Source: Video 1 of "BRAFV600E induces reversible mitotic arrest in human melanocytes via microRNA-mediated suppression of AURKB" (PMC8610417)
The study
The authors compare RNA from melanocytes of healthy skin, moles (nevi) and melanomas, pick out microRNAs, introduce them into primary human melanocytes in culture, and test what they do to the cells.

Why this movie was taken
It follows individual melanocytes given one of these microRNAs, MIR211-5p. The caption says the cells were transduced; the main text describes nucleofecting synthetic mimics, so the delivery method is not certain. Imaging is label-free quantitative phase imaging, with no fluorescent marker. Grey level follows the printed scale, from -0.8 (black) to 15.9 µm (white); brighter means optically thicker or denser. There is one panel, a single field, with no control beside it. The movie covers four days; the text gives hourly images for the related experiments, which fits about 97 distinct frames, but no clock is printed. The printed scale bar is 200 µm, marked every 50 µm.

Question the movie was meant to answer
How do individual melanocytes given MIR211-5p behave over four days, in shape, size, division and survival?

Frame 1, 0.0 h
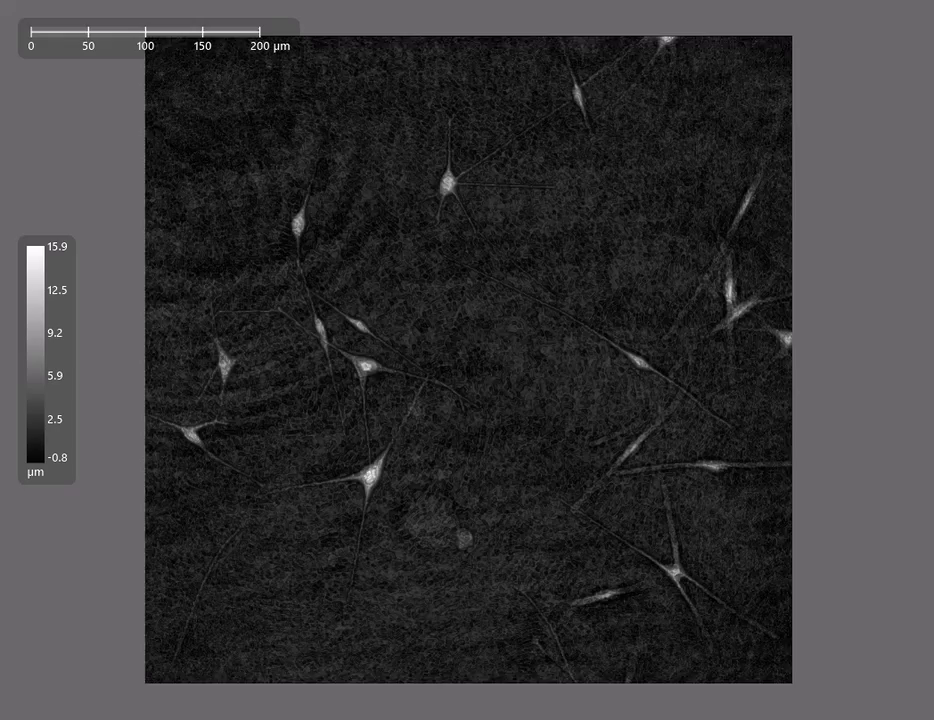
These are primary human melanocytes, the neural crest-derived pigment cells that in skin use long dendrites to pass melanosomes to keratinocytes. In culture, with no keratinocytes to supply, they still build microtubule- and actin-supported dendrites and crawl. They divide when growth factors drive them through the cell cycle, usually drawing in and rounding up for mitosis. MIR211-5p is normally made in this lineage, from an intron of the MITF target TRPM1, and represses many mRNAs at once. Raising its level therefore asks whether that repression alters shape, growth, division or survival, with effects expected over hours to days as existing proteins turn over.

At the start the cells are sparse, attached and apparently in interphase. Roughly fifteen to twenty lie in a field nearly 600 µm wide, most of them bipolar or with three to five thin dendrites, some reaching about 100 µm and crossing or touching neighbours. Optical thickness, which tracks dry mass, is concentrated in small cell bodies, where the uneven texture probably reflects nucleus and organelles, perhaps melanosomes. No cell is clearly rounded for mitosis, paired as fresh daughters or fragmenting. The time since delivery is unknown, so this shape cannot be called a pre-treatment baseline, and without a control it cannot be credited to the microRNA.

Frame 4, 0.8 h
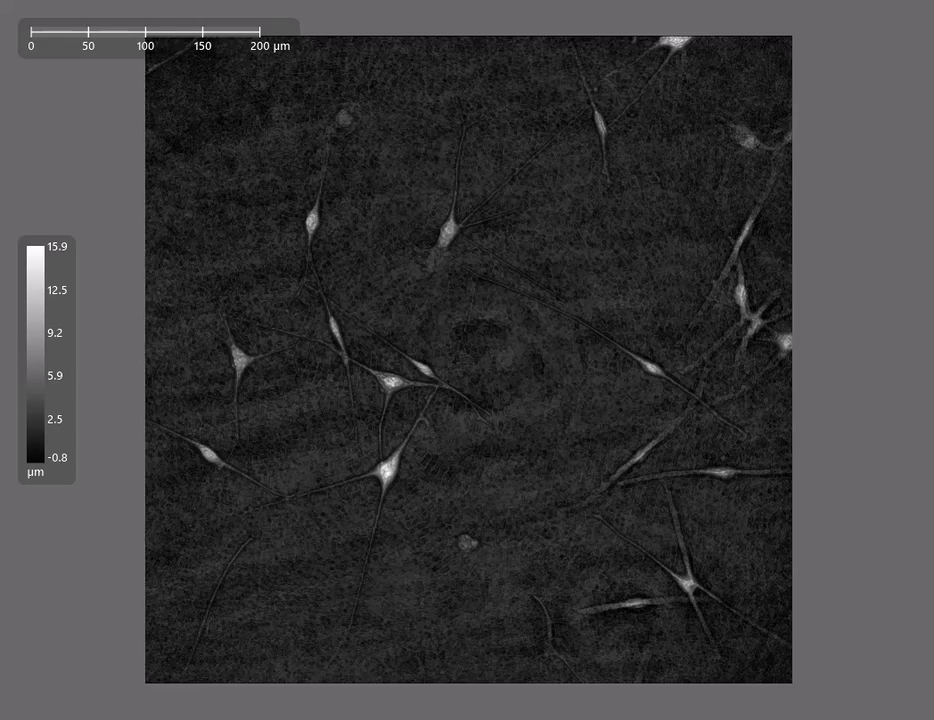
The melanocytes are actively migrating, and some move the cell body along dendrites they have already laid down. Once the shift of about 10 µm shared by most cells is discounted as stage drift, the slender cell in the left-central cluster has slid its body roughly 50 µm along its own process in under an hour, its leading end thinning toward the dendrite crossing. The many-branched cell above has moved about 35 µm away from its long dendrites, which now trail behind, while a thin, broad lamella replaces fine processes on its advancing side. Actin polymerization probably extends that front, with actomyosin contraction pulling the body and nucleus after it.

Dendrites also remodel: one lower-left cell loses a side branch and becomes bipolar, and its neighbour extends a new one. A flattened cell near the upper right edge has probably crawled in. No division or death is visible. Such motility cannot be attributed to MIR211-5p without a control.

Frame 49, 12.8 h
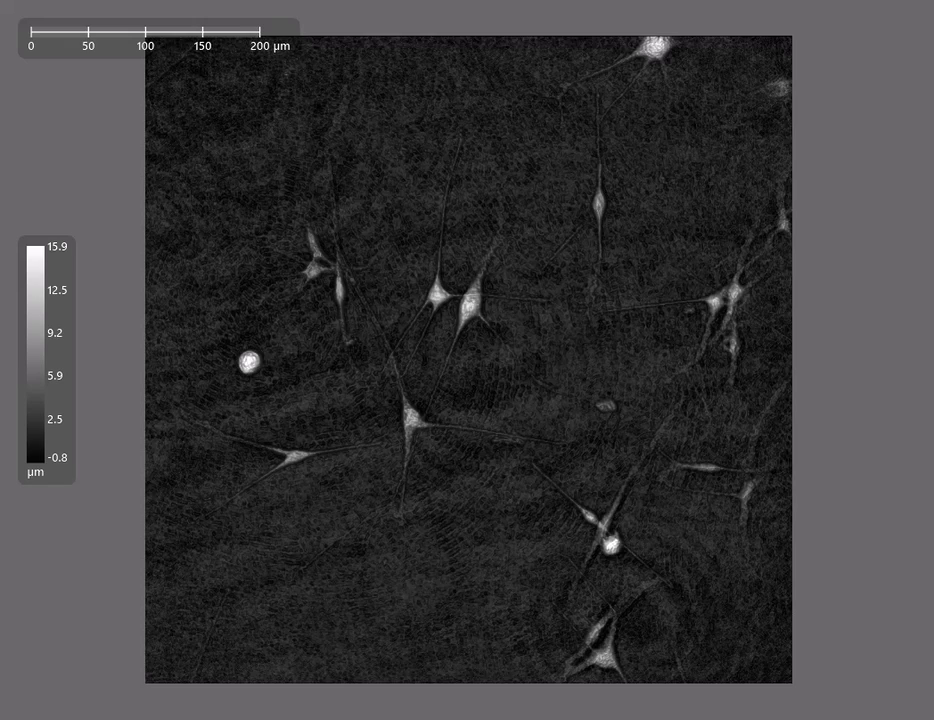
The melanocytes are already cycling: by half a day at least three have probably divided and two more are rounded. A thin bipolar cell at the right edge drew itself along its long process into a bright sphere at 9.9 h, and two small cells lay there by 11.0 h. A branched cell above it was two touching spheres at 11.0 h. The triangular upper-left cell retracted along its process, and a bright sphere beside a smaller body at 11.8 h became two spreading daughters by 12.8 h. Loosened adhesion, cortical actomyosin and osmotic pressure normally drive such rounding.

The three-branched cell on the left kept its dendrites through 10.7 h and by 12.8 h is an isolated, optically thick sphere about 20 µm across. Its smooth outline favours mitosis, though death is possible until daughters appear. A smaller cell has rounded beside two crossing melanocytes at lower right. Rounding alone does not prove division: the slender left-central cell contracted near 4.8 h, then re-extended as one cell.

Two central cells crawled into contact by 8.8 h and had separated by 12.8 h, so contact neither stopped nor merged them. Any MIR211-5p effect has not yet blocked division, remodelling or migration.

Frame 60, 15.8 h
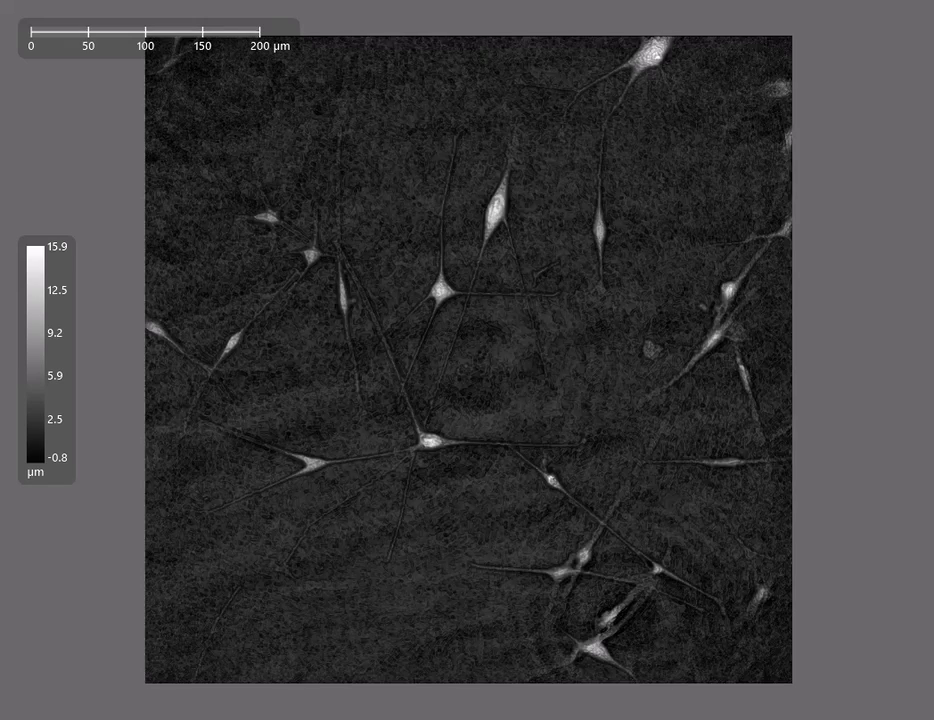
The two rounded cells were in mitosis, and both appear to have divided, which settles the earlier doubt about death or detachment for the left one. By 13.9 h the left sphere has become two unequally spread bodies. By 15.2 h both are slender and bipolar, and they now lie about 70 µm apart, their processes still meeting in a V. The lower-right sphere also gave two small bodies by 13.9 h, then probably the two cells now stretching in opposite directions, although crossing neighbours make that lineage less certain.

Furrowing therefore took roughly an hour or less. The daughters then rebuilt adhesions and dendrites within about two hours, probably as the mitotic cortex relaxed and microtubules reorganised. The meeting processes could hide an unsevered midbody, which cannot be resolved here.

The larger central cell slid nearly 90 µm upward, trailing a long process. MIR211-5p, if active in the dividing cells, had not yet prevented mitotic entry or daughter separation.

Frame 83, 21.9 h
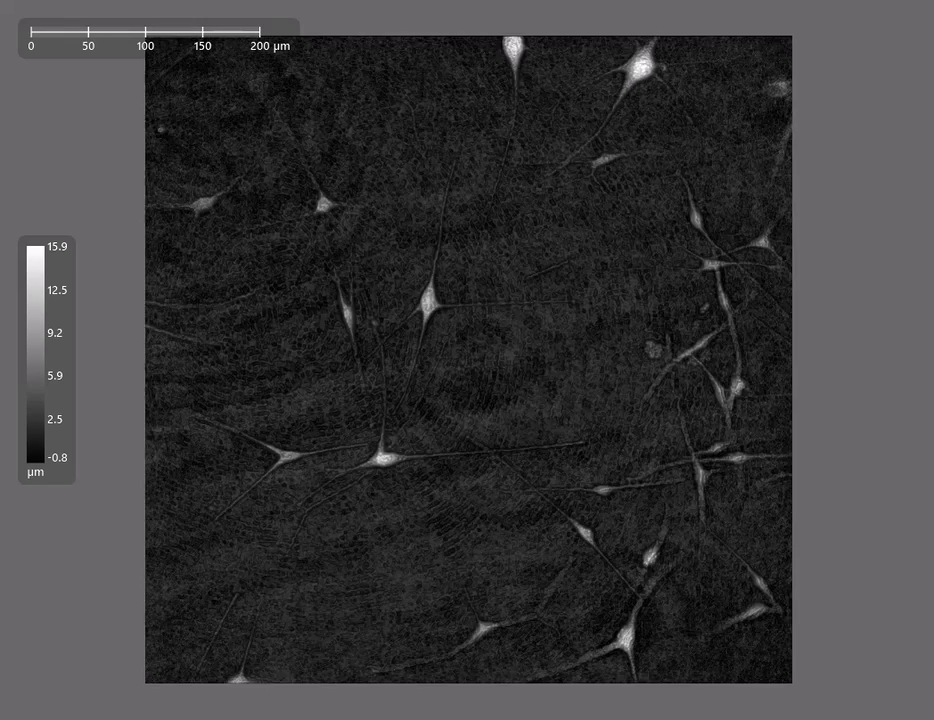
The melanocytes are still cycling. The slender bipolar cell in the upper centre kept its processes at 16.8 h, yet by 17.9 h it had been replaced by two compact bodies. By 19.8 h these daughters were bipolar and about 100 µm apart, and one then crawled into the cell group on the right. Retraction, rounding and furrowing therefore fit within about an hour. A second bright sphere, above the lower-right cells at 16.8 h, probably divided too, although its parent is uncertain. Within the right-hand group a slender cell became a bright, compact body at 19.0 h and two small branched cells lay in its place by 19.8 h, so it probably divided as well.

The left-hand daughters, born before 13.9 h, crawled toward the left edge and their bodies had left view by 21.9 h, so their loss is not death. The branched central cell moved its body about 45 µm leftward while its rightward dendrite's tip stayed put, suggesting that the tip remained anchored as the process lengthened.

No cell visibly fragments. If MIR211-5p is restraining proliferation, it has not stopped these divisions by 22 h.

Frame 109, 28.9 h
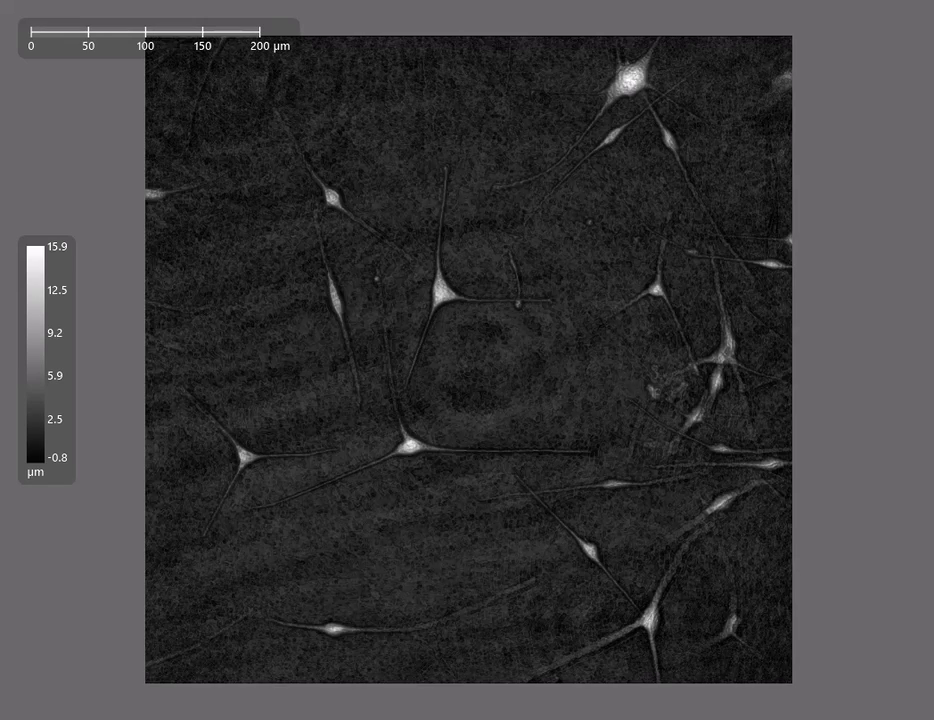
The melanocytes mostly migrated and remodelled dendrites during these seven hours, with no clear mitotic rounding or new daughter pair. Hourly sampling could miss a short mitosis, and about two dozen unsynchronised cells can pause by chance, so this lull is not evidence that MIR211-5p arrested them.

One branched cell at the bottom became bipolar and carried its body about 130 µm leftward, keeping a long rear process probably still adhered. The two branched cells sharing a dendrite contact at left-centre pulled apart over about three hours, their bodies going from roughly 80 to 150 µm apart between 24.9 and 27.8 h, as both crawled away from the contact. A compact lower-right cell elongated and moved upward beside its neighbour's dendrite. Cells left at the upper and left edges, including the largest of the migrating cells, so a lower count here does not mean death.

In the right-hand cluster, a thin, lumpy, dendrite-free body already present at 21.9 h became irregular granular material once cells crawled against it. It is probably debris they displaced and broke up, though a dying cell's remains cannot be excluded.

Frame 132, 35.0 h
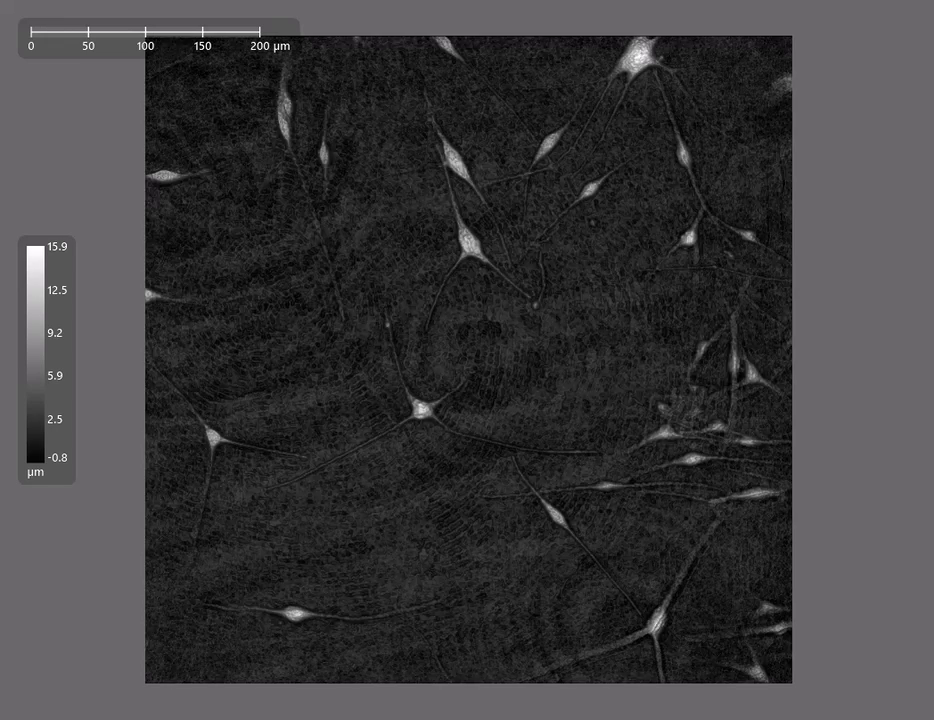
Melanocytes are dividing again, and one event may be an abnormal, three-way division of a giant cell. Between 29.9 and 31.0 h, three thick, rounded bodies in contact, one clearly larger than the other two, appeared above the central branched cell on substrate that had been bare. They could have landed from suspension. They could also be three products of the large migrating cell that left over the upper edge about 100 µm away by 23 h: together they carry about the same integrated optical thickness, a proxy for dry mass, as that cell did, and each small body matches an ordinary bipolar melanocyte. The return itself falls between frames, so neither reading is proved. All three flattened and extended processes within one to two hours, so they are viable; one has since moved to the upper edge.

Two bipolar cells at upper left crawled past each other, then one probably divided: at 34.0 h, two small round bodies sit beside a single spindle. One presumed daughter is now elongated below the larger cell; the other may be hidden or out of view. The right-hand cluster probably divided too, with small round bodies at 31.0 h followed by an extra slender cell.

The lull has therefore ended without evident MIR211-5p arrest.

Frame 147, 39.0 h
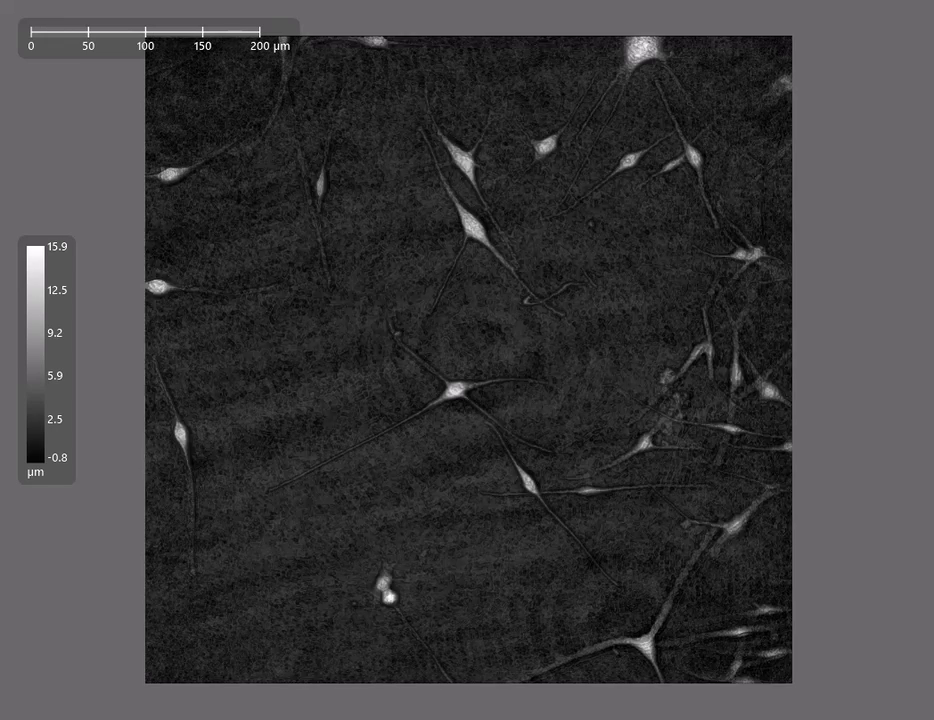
Melanocytes continue to divide, most clearly in the right-hand group, where one cell can be followed from rounding to two daughters. It compacts by 35.8 h and is a bright sphere by 36.9 h, yet a fine process still appears attached. Mitotic rounding therefore need not withdraw every dendrite, and a retained one may keep the cell anchored. By 38.5 h there are two touching spheres; at 39.0 h one daughter is probably the new slender cell beside the bipolar neighbour, the other probably joined to the cell below, so respreading is quick.

A bright, compact pair with a thin tail appears at lower centre at 39.0 h. The bipolar cell seen some 110 µm to its left at 38.5 h is gone, so it may have moved and divided, but landed or dying cells are also possible.

An upper-centre cell has withdrawn its long processes but remains angular, so it is not clearly mitotic. MIR211-5p has still not visibly stopped division.

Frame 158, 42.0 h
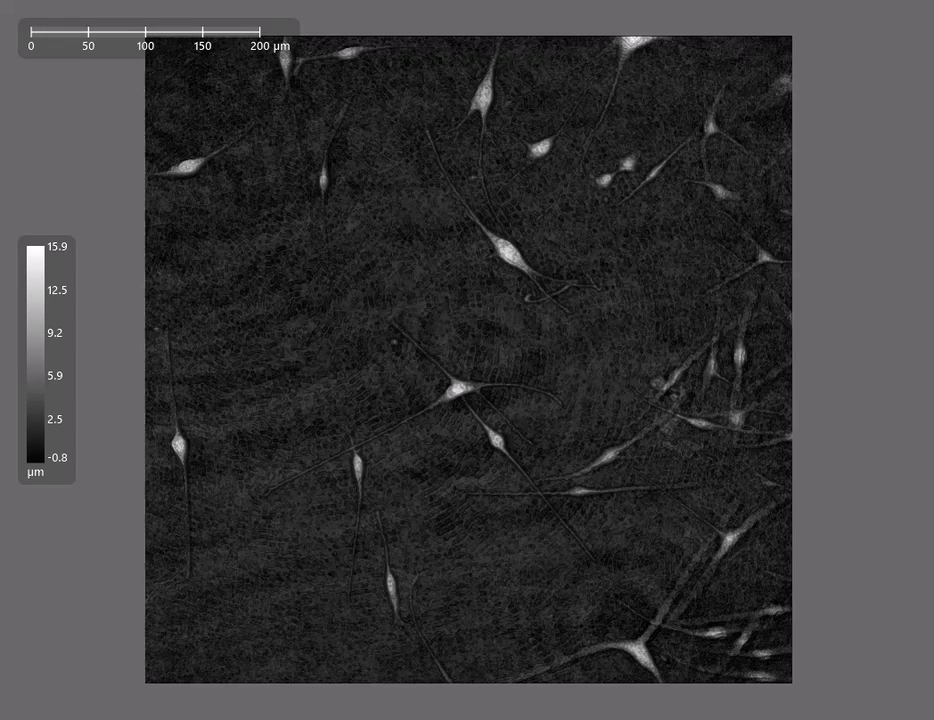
The melanocytes continue to proliferate, with two fresh divisions among the upper-right cells. One bipolar cell still has its long processes at 40.1 h, is a bright sphere by 40.9 h, and is replaced by two branched daughters about 55 µm apart by 42.0 h, so rounding, furrowing and respreading took under two hours. Its larger bipolar neighbour was still spread at 40.9 h, but two compact bodies now lie in its place, joined by a short link that is probably an intercellular bridge.

The ambiguous lower-centre pair now looks like a division: both bodies put out processes by 40.1 h, became bipolar by 40.9 h, and are over 100 µm apart. Dying cells are thereby excluded, though a landed pair is not entirely.

The compact upper-centre cell has stayed angular and undivided for three hours, which argues against mitotic rounding. MIR211-5p has not blocked mitosis or cytokinesis in the dividing cells, but without a control a slower division rate remains possible.

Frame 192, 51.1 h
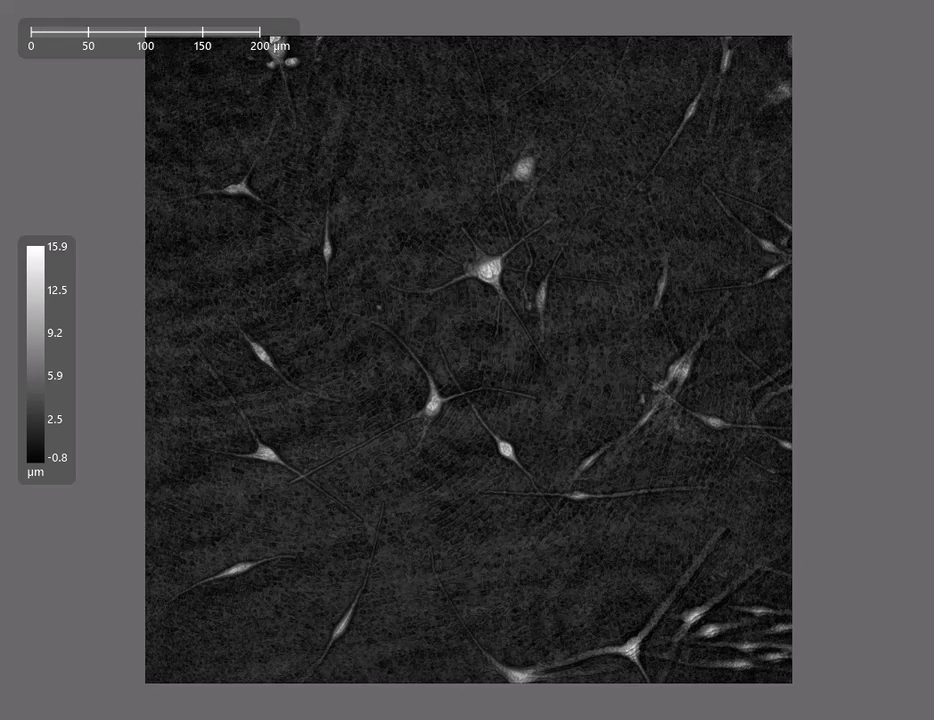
The melanocytes divide in a burst at 43.9 h, then spend the rest of these nine hours migrating and reshaping. At the left edge a thick bipolar cell, spread at 43.1 h, is two spheres joined by a neck at 43.9 h, and one daughter is spread with processes by 44.9 h. Below the right-hand group another bipolar cell rounds fully at 43.9 h and leaves two cells on the same track an hour later. A third sphere within that group at the same time probably divided too, though its daughters are hard to trace. Chance or shared ancestry could explain the timing.

The largest central cell switches from bipolar to strongly dendritic: it adds side processes by 44.9 h, is star-shaped by 48.1 h and carries about seven dendrites by 49.5 h, its body staying nearly in place. It is also growing without dividing; failed cytokinesis earlier is possible, but nuclei cannot be counted here.

One of the bodies linked at 42.0 h became a slender bipolar cell and crawled over 100 µm to this large cell, supporting division. Two left-hand cells passed each other, one travelling roughly 130 µm.

The compact upper-centre cell became rounder by 46.5 h, then fuzzy-edged by 51.1 h, without daughters; it never became as thick as the mitotic spheres, so quiescence or stress fits better than delayed mitosis. MIR211-5p has not stopped division.

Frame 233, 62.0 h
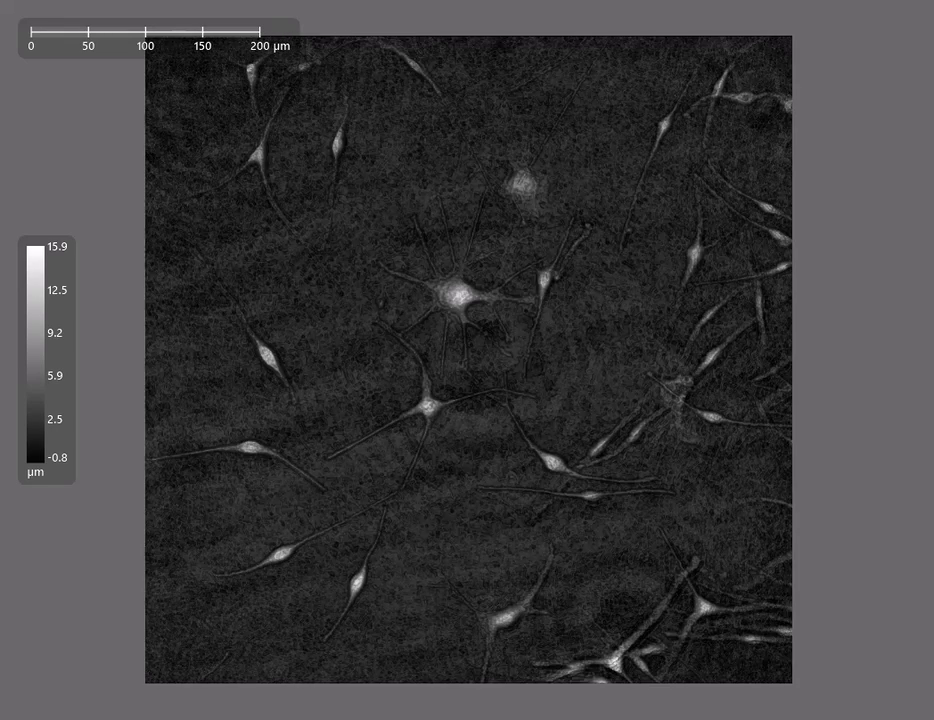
The melanocytes spend these eleven hours mostly repositioning, but division continues. In the right-hand cluster one of two parallel slender cells, still spread at 55.9 h, is two touching spheres at 57.0 h and two separate, process-bearing cells by 58.0 h. Spheres at the upper edge at 55.1 and 59.1 h are probably further mitoses, though their daughters lie partly out of view.

The large central cell passes through a polarised phase: it elongates from 54.8 to 58.3 h with a broad lamella, shifts about 35 µm, then by 60.2 to 62.0 h radiates roughly ten dendrites again. Polarity is therefore reversible. Its integrated optical thickness, a proxy for dry mass, is now about two and a half times its value at 10 h, so it keeps growing while undivided.

The branched cell below extends a new dendrite from a stub to about 90 µm by 56.7 h, where it meets a bipolar neighbour's process. That neighbour's body then backs away about 40 µm after 60.2 h while its long process stays in place, suggesting adhesion at the tip.

The compact upper-centre cell flattens and spreads a diffuse skirt without daughters, and it gains rather than loses mass, which favours a living, enlarging, non-dividing cell over decline. In the right-hand cluster, the granular remnant persists as cells disperse. MIR211-5p's effect on division remains undetermined without a control.

